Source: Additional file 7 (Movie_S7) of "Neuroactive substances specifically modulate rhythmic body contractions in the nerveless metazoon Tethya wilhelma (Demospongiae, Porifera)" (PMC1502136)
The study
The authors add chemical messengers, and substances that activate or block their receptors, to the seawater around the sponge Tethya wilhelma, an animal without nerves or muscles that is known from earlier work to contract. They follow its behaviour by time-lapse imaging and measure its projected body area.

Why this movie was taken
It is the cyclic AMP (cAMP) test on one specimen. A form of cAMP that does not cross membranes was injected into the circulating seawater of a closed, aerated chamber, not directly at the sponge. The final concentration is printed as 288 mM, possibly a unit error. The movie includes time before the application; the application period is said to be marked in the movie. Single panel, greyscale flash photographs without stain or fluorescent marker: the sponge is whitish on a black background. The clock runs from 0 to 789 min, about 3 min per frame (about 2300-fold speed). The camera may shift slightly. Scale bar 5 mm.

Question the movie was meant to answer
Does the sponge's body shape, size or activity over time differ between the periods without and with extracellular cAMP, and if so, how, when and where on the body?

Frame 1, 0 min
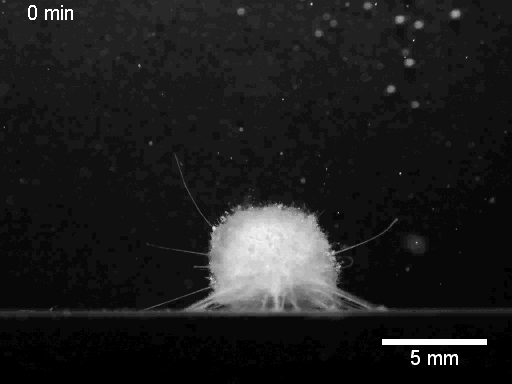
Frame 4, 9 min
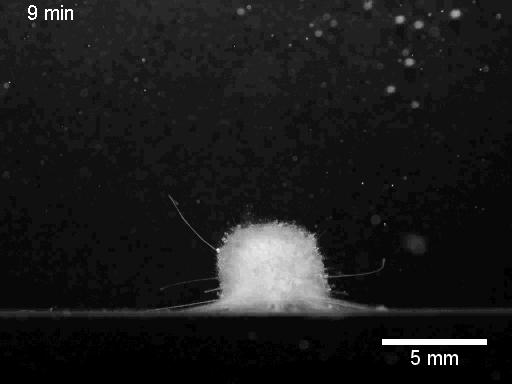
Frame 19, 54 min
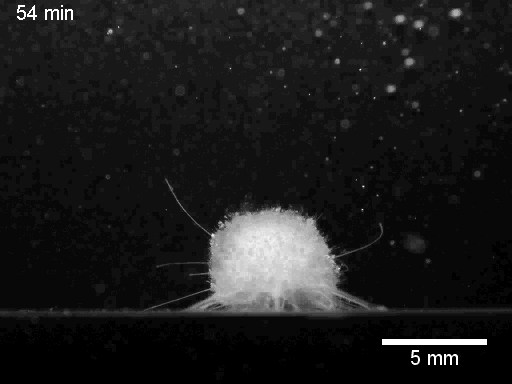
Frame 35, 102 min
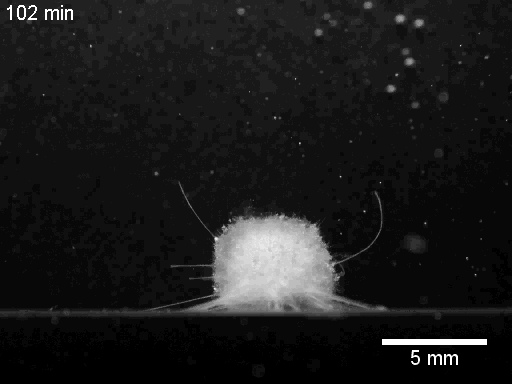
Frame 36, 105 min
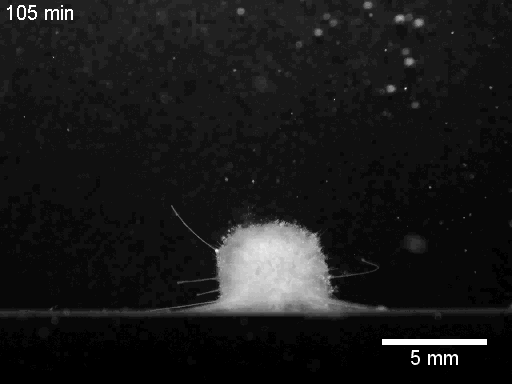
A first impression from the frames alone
One filament lengthens and thins while adjacent filaments shorten and thicken. Frames: the lower mid-flank filament projects about 1 mm at the start, looks as long as its neighbour by about 156-162 min, clearly exceeds it by 201-252 min, and reaches roughly 2 mm at 336-360 min. Over the same period the neighbour just above it shrinks to a thick stub and the upper filament shrinks from nearly 4 mm to a stub. This lower filament then shortens itself from about 540 min until it is almost gone by 765 min. The earlier notes and summary describe only dwindling. Inference: filaments millimetres apart are in opposite states, so each probably has its own extend-retract programme, perhaps exchanging cells or spicules, rather than obeying one body-wide signal. Rotation into the image plane is the main rival, but the paired change of thickness with length fits tissue redistribution better.

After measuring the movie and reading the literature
Neighbouring sponge filaments can change length oppositely
On one flank of a nerveless sponge, one thread-like body extension slowly more than doubled in length while becoming thinner and fainter, as the thread about half a millimetre above it shrank into a thick bright stub, and similar opposite changes are seen in two of four other movies opened.

What remains untested comes first: no movie has a second viewing angle, a label or an untreated full-length control, so cause and mechanism are inferred. 

Tethya wilhelma carries thin body extensions, spicule bundles in a thin tissue layer (PMC2749020). The first reader saw one lengthen while its neighbours shrank. That is real. Two filaments rooted about 0.6 mm apart can be followed through repeated contractions. The upper shortens from 3.06 to 1.26 mm in 200 min and ends as a stub; the lower grows from 0.86 to about 2.0 mm by 375-390 min, then retracts to about 0.5 mm. Early rates are -10.9 and +4.2 um/min. Retraction is under way by about 450 min, earlier than the reader thought.

Thickness goes the other way. Width and contrast both moved opposite to length in 7 of 7 measured phases, from 6 filaments in 3 movies, one of them marginal. The best-resolved case is the nicotine movie, where one filament stretches 21 to 99 px while narrowing 5.6 to 3.2 px, and the one above shrinks 120 to 21 px while widening 3.0 to 6.5 px. An anchoring filament in the main movie shows no such trend. Opposite neighbours appear in 2 of 4 other movies opened; the NO-donor movie showed none in sparse sampling and the glycine movie could not test it.

Several measurements cut against a tidy reading. Width squared times length, a volume proxy, ranged from 0.64- to 2.18-fold, and total brightness from 0.56- to 1.67-fold, so volume is at best loosely kept. The lower filament's width correlates only weakly with length (rho -0.46). Apparent length dips slightly in most contractions, by up to 0.12 mm in the median, far below the 1.1 mm growth. The body front did not turn during growth, so rotation remains a weak rival; it is untested for the retraction.

The interpretation is partly supported. Neighbours can be in opposite states, and cAMP did not start this, since it precedes the label. Exchange between them is not supported: the growing filament's brightness fell and the shrinking one's rose. But "own programme" is too strong. On the right flank of the adrenaline specimen 3 of 3 measured filaments lengthened together, while its left flank was mixed, so a regional signal may act as well.

The paper names elongation and retraction as ordinary but Figures 5 and 7 plot only body area. A 2004 paper on body extensions (cited) could not be opened and may describe this. What is left is a modest quantitative addition to known behaviour.

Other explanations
1. Rotation in depth (about 6%). For: single camera; foreshortening also raises brightness per projected length; apparent length dips slightly in contractions (medians -0.12 to +0.07 mm). Against: the lower filament would have to start at least 64 degrees out of plane and its neighbour swing the other way (geometry); body-front texture shifts only 0-2 px between frames 31, 61 and 98 (matching weak later, so not tested for the retraction); rotation does not change true width, yet width doubles in S1. The dips are ten-fold smaller than the 1.1 mm growth.
2. Mistaken identity (about 2%): row tracks are continuous with order kept.
3. Focus, exposure or compression (about 3%): the anchoring filament does not follow. Background steps near frame 115 and a scene shift at frames 117-128 come after the crossover.
4. cAMP: excluded as the start of the opposite states, present before the label. The later retraction begins during cAMP and continues after wash; with one filament its cause cannot be told.
5. Transfer of material between neighbours (about 5%): brightness totals go the wrong way, but only labelling would exclude it.
6. Body-wide or regional signal with filament-specific responses (about 35%, compatible with the best explanation): supported by the S5 right flank.
7. Bud formation on stubs: none seen from these two filaments.

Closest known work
Nearest opened: PMC1502136 (source). Same: elongation and retraction of body extensions named as normal behaviour. Left as new: opposite states of adjacent filaments, rates, and the inverse relation of length and thickness.
PMC2749020 (opened in passages; T. wilhelma budding): filaments are megasclere bundles in a thin tissue layer; tubercles may grow into longer filaments and stalked buds; cells and skeletal elements are transported along the bundle. Same structures and a plausible mechanism; no filament time course in the passages read. It cites Nickel & Brümmer 2004 on body extension types and their function in movement, and Nickel et al. 2002 on cellular movements in locomotion. I could not open either; they are the likeliest to contain this already.
PMC4237394 and PMC11347921: word searches only; nothing on extension movement.

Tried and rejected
The first tracker swapped filaments and was discarded; the replacement has outliers at frames 76-80, 98, 135 and 147. A check gave no output and was rerun as a check. Rotation, exposure and cAMP were tested as causes of the opposite states and not supported; texture matching weakened after about frame 181 (correlation down to 0.32). Strict volume conservation was tested and does not hold. Transfer between neighbours was tested by brightness and not supported. My earlier statement that filament length holds through contraction was too strong: it dips slightly in most. One profile in S5 (frame 75, contrast 5) missed the curved filament and was not used. Six searches and one on spicule transport found no openly readable study of filament length dynamics.

